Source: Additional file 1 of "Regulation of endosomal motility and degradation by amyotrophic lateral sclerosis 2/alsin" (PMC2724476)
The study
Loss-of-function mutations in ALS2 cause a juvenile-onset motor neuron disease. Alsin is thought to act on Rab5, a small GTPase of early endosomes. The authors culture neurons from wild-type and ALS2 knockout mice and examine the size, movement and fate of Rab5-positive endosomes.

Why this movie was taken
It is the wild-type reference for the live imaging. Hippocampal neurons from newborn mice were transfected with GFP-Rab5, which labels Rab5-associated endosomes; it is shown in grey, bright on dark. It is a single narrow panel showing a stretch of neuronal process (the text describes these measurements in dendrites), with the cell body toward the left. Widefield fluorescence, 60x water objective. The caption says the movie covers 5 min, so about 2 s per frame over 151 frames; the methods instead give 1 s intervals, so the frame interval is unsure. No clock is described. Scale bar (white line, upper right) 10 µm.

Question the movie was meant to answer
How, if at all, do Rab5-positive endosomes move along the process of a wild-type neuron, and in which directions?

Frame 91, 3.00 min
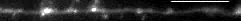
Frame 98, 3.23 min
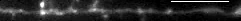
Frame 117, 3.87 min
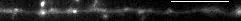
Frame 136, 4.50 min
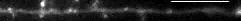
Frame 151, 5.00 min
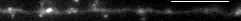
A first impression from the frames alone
An endosome leaves the shaft, is held in a projection for over 1.5 min, then returns compact to near its starting station. The bright endosome sits outward of the projection's base until about 2.6 min. It slides inward, turns off the shaft by 3.10 min, and stays about 1 µm off the shaft until about 4.83 min. By 5.00 min it is back on the shaft, again outward of the base and within a few tenths of a µm of its 2.4 to 2.57 min station. The notes describe the entry and exit but not the return to nearly the same station. The endosome stays bright and compact throughout, so it was not visibly consumed or stripped of Rab5. Inference: this is a round trip between a shaft docking site and a projection, for example to deliver or collect receptors, with a microtubule-actin motor handover at each end. The final abrupt exit after slow creep resembles a tether yielding. The projection's identity (spine, filopodium or branch) is unknown.

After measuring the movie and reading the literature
Early endosome visits a side projection, then returns
In one wild-type neuron, one bright early endosome leaves the main process, spends nearly two minutes in a thin side projection, dips toward the shaft and back once on the way, and then comes back close to where it had been.

What cannot be tested here comes first: nothing labels the projection, the motors, the cargo or the microtubules, so the cause of this trip and its purpose are open. What is seen is one round trip by one endosome, in the only wild-type GFP-Rab5 movie of the paper.

The bright spot sits at x 49-51 until about frame 89, slides inward, turns off the shaft at frames 92-93 and reaches 1.4-1.5 µm from the shaft axis by frame 94. It comes back at frames 147-149 and ends about 0.15-0.3 µm from its earlier position. The path is unbroken and the projection goes dark as the shaft spot appears, so a swap is very unlikely. The shaft moves by only a few tenths of a pixel.

Three parts of the first reading need correcting. First, it was not simply held: at frames 98-109 it came almost halfway down and went out again. This coincided with a long-range endosome running past the base, the only clear passage during the dwell, but chance gives such a match 8-16% of the time, and the descent began early. Second, the exit is slow creep and then steps like ordinary transport (paper mean 0.29 µm/s); no yielding tether is needed. Third, the 'station' is a stretch used earlier by other bright endosomes, and the endosome is still moving when the movie stops, so a docking site is not shown. Conservation of Rab5 is not shown either: the spot is clipped, bleached and was merged with other material before leaving. It did stay compact, though elongated while moving.

The projection existed from frame 1 as one of two faint limbs 1.7 µm apart. It could be a spine, filopodium, looped branch or lamella.

A second endosome made a shallower visit off the shaft, 0.4-0.7 µm, at x 70. None of the four other movies shows a visit, but they have few clear projections and mostly still endosomes, so nothing follows about alsin.

Fig 3A appears to plot this dendrite, but a kymograph collapses sideways motion, and the text describes only movement in dendrites. The two scale bars disagree by about 25-30%, an uncertainty on every distance.

The nearest opened paper reports vesicles that enter hippocampal spines, dwell about 160-170 s and leave. What is left is a Rab5 example with a return near its start: a new instance of a known behaviour.

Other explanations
(1) A different endosome appears while the first leaves focus: about 3%. Against: f147-149 show one object at y 6.9, 9.2, 9.7 while the projection empties.
(2) Separate crossing neurite: about 5%. Against: an endosome cannot pass between cells, and this one both enters and leaves by the shaft. Not excluded by a membrane marker.
(3) Looped branch, lamella or broad protrusion rather than a spine, with the 'station' at the foot of its second limb: about 40% for the anatomy; compatible with the best explanation. The two limbs are 9-10 px (~1.7 µm) apart and the 21 px strip cuts them off.
(4) Drift or focus: excluded to a few tenths of a pixel; the background flash at f75-80 precedes the event.
(5) Tether yielding at exit: under 15%. Creep over f138-146, then steps of 0.14-0.5 µm/s across the two axes, as for normal transport; the reversible descent at f98-109 argues against a rigid hold.
(6) Receptor delivery or collection, and a microtubule-actin motor handover: untested.

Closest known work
NEAREST, PMC5411814 (opened): KIF1A and syt-IV vesicles enter hippocampal spines, dwell (control means 160 and 171 s) and exit (47% for KIF1A). Same: entry, dwell of similar length, exit. Differs: other cargo, identified spines, microtubule route. Left as new: a Rab5 example, with return near the starting place and a mid-visit dip, n = 1.
PMC5624785 (opened): recycling endosomes mobile in dendrites and resident in spines; not Rab5, no round trip in the passages read.
PMC6669925 (opened): dendritic lysosomes stall at actin patches, often at spine bases, myosin Va as tether; no entry and return.
PMC7546627 (opened): transient, myosin V dependent ER visits to spines; continuous organelle, 10 min sampling.
PMC11326776 (opened): cites earlier reports that AMPA-receptor endosomes enter spines.
PMC6304382 (opened): GFP-Rab5 motility in hippocampal dendrites by kymograph; no spine visits in the passages read.
PMC2808209 (opened): GRASP-1 endosomal domains; not this event.

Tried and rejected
Conservation of Rab5 by flux: inconclusive. Step detection off the shaft in all five movies: found the known event (x 42, f93) as positive control; the large hit in the rescue movie (x 124, f43) was a big endosome moving along and slightly below the shaft. Link of the mid-visit dip to the passing runner: chance 0.08-0.16, not accepted. Tracker failures: the faint low spot at x 41 (jumped to the base spot) and a retrack of the runner (lost); neither is used. Literature search for a Rab5 round trip to a spine or filopodium found no direct case, but it covers only open titles and abstracts.

